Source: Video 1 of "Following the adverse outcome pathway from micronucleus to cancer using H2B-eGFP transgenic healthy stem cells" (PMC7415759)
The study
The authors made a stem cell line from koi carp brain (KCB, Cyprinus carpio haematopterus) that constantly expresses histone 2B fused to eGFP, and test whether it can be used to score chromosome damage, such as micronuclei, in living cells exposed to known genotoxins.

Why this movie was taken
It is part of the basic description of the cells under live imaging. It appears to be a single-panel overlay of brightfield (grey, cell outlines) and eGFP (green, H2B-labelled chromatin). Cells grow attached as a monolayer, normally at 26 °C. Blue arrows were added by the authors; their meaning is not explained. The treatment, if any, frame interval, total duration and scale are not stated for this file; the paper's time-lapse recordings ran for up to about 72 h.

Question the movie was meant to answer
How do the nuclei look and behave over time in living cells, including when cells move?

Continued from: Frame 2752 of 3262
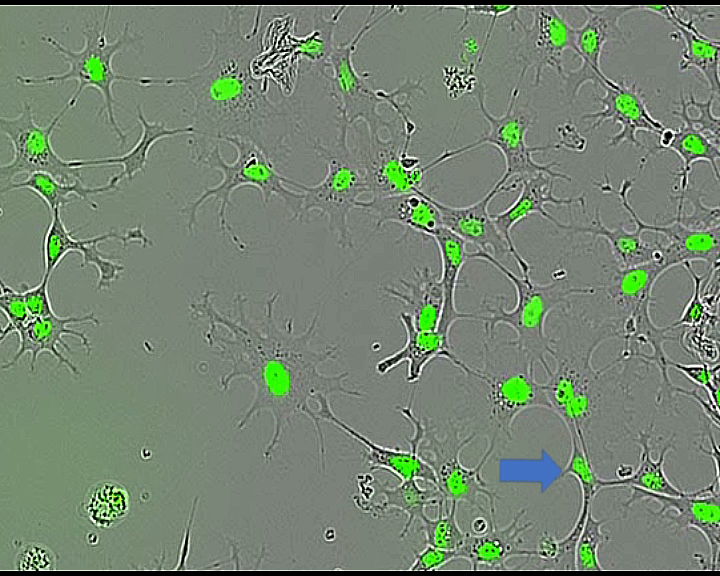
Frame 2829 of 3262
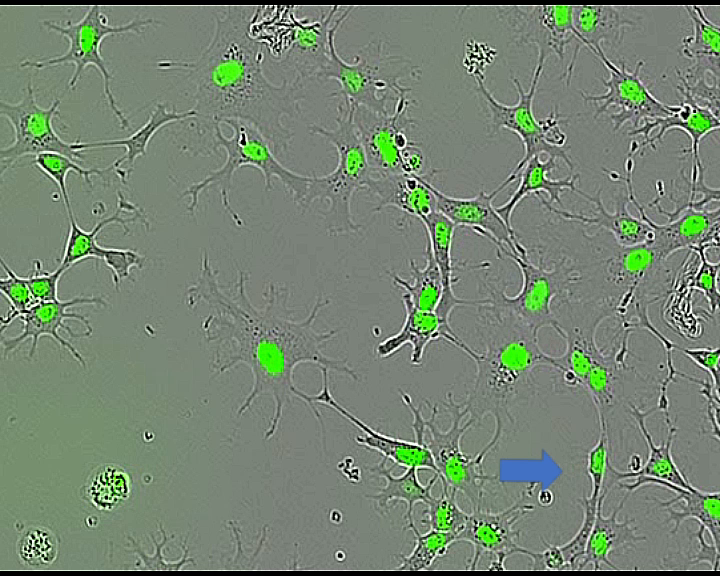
Two doubtful H2B structures become clearer. The multilobed nucleus separates into two ovals that barely touch within one undivided cell, so I now favour a binucleate cell over a lobed nucleus; with no mitotic figure seen, recent division is less likely. In the upper chain, the H2B patch late on stands clear of the nucleus as a small, granular body with its own refractile rim. That outline suggests an apoptotic body, engulfed or lying on the cell, and weakens the micronucleus reading.

The arrowed cell narrows into a spindle as its side link to the stellate cell thins or is lost. Its nucleus turns upright and stays whole, consistent with the remaining lengthwise pull dominating.

In the left-hand chain, the forked cell advances into its fork: its body broadens and its nucleus shortens, while its link to the cell above is drawn into a thin strand, as expected when two cells pull apart. Higher in the group, the stellate cell's contact with the large granular cell breaks early, leaving an H2B-free stub.

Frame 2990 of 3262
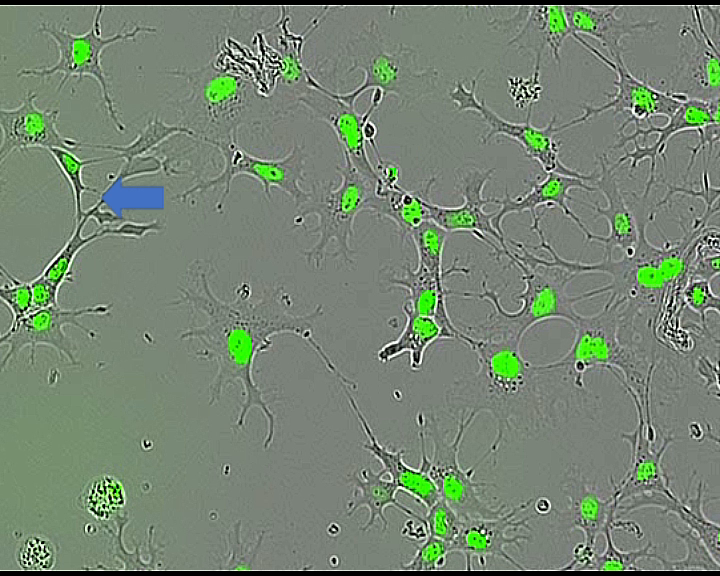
The network changes partners, and nuclei adjust as tension is redirected. The formerly arrowed spindle cell loses its pull toward the binucleate cell midway; it slides away and spreads, and its rod-shaped nucleus shortens into a paler oval, consistent with elastic recovery. The binucleate cell's long arm now joins the neighbouring stellate cell. Its two nuclei swing side by side and stay together, again arguing against division. A gap between the spread cells steadily widens, probably through contraction around its rim.

In the left-hand chain, the thin strand between the forked cell and the cell above breaks early. The forked cell's nucleus retreats toward the rear cluster while its front reaches the H2B-free branched body as a thin sheet. The cell above then extends a new process, and the two cells meet again at the arrow; its nucleus has swung toward that axis, suggesting traction through the contact.

In the upper chain, the granular H2B body is left well away from the elongating nucleus, further weakening the micronucleus reading. The large spread cell crawls off, drawing its tether thinner. I see no clear mitosis.

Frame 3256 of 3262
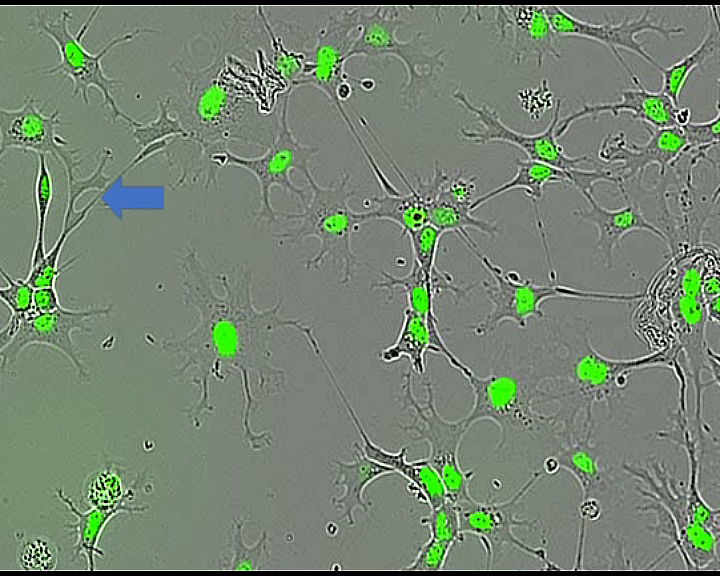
The network opens under tension as cells let go of one another. The gap between the spread cells grows until its rim thins into strands that part, and the upper cell is left compact, with a long straight process to the refractile material. The double nucleus beside the gap flattens sideways, then becomes compact again without dividing. Its lobes merge into one outline, which either one lobed nucleus or two overlapping nuclei could give.

In the left-hand chain, the spindle cell shifts its pull from the arrowed junction to the rear cluster, and its nucleus becomes a thin, intact rod, as expected from lateral actomyosin squeezing. The arrowed process instead becomes a strand toward the H2B-free branched body, while its own nucleus withdraws into the cluster.

In the upper chain, the front cell moves toward the refractile mass, stretching its tail while its nucleus broadens. The granular H2B body travels separately to the chain's other side, which favours debris over a micronucleus. I see no clear mitosis.

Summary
These koi brain cells anchor to the substrate and neighbours, pull on those contacts, and release them. Their nuclei travel along as deformable but intact bodies, and H2B-eGFP reports where the chromatin is. The culture begins sparse and mostly in interphase, then proliferates. Three cells condense their chromatin and divide by frame 414, two more by 820, one with a clear anaphase at 1065, three more between about 1650 and 1925, and two near 2200; I found none after that. Sisters usually respread and disperse, but one pair at the open edge stays rounded and in contact from about 800 to 1590 before spreading. At about 1610 a large isolated cell collapses, blebs, then swells into a granular body that never respreads, so it probably died. Throughout, nuclei become rods as cells narrow and ovals as they spread, consistent with reversible actomyosin squeezing resisted by lamins and chromatin; lateral stress fibres can deform nuclei in other cells (PMC4177564), but neither force nor these molecules were imaged here. From 2374 to 3256, cells mainly exchange contacts: strands tighten, break, are remade or stay anchored. No micronucleus was established.

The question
The movie answers this well for shape and movement. Interphase nuclei are mostly smooth ovals with unlabelled, probably nucleolar, spots. They move with their cells, turn, stretch and recover without visible breakage; frames 988, 1289, 1590, 2374 and 2990 show this best, and 3256 shows an intact rod. The label also follows chromatin through division, from compact plate to parallel bars to two nuclei (1045 to 1069, and near 1900 and 2210), and into a probably dying cell. The movie is weaker on chromosome damage: the best H2B-positive candidate beside a nucleus (2752) separated and travelled independently (2829 to 3256), and another small H2B body simply drifted through (2630 to 2750), both favouring debris. Saturated label, overlying granules, and unknown treatment, timing and scale prevent micronucleus rates, migration speeds or claims about nuclear-envelope integrity.

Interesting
First, several cells divide while keeping branched processes, and the daughters separate along the line of those processes, whereas the isolated cell rounds up fully. Retained adhesions may orient the spindle, but in HeLa cells spindle movement did not depend on adhesion sites and could follow the interphase long axis through cell-intrinsic cortical patterning (PMC7521479). The movie cannot separate these. Micropatterned adhesion, labelled tubulin and laser-cutting of processes would test it.

Second, one cell's nucleus leaves its branched cytoplasm along an arm (about 2005 to 2155), and the H2B-free body persists to 3256, still branching and exchanging contacts. The nuclear exit is clear; whether the body stays connected to its cell is not. It is distinct from the H2B-free strand at the culture's right. A membrane label would show whether it is shed, and tracking how long it survives.

Third, the right-hand cell's paired H2B lobes can be followed from about frame 320 to 3256, through rod, bent and side-by-side shapes, without a mitotic figure. A stable binucleate or lobed state is well supported; its cause, perhaps failed cytokinesis before the movie, is a guess. Confocal stacks with lamin labelling, DNA content and lineage tracking would test this and its link to genotoxic damage.

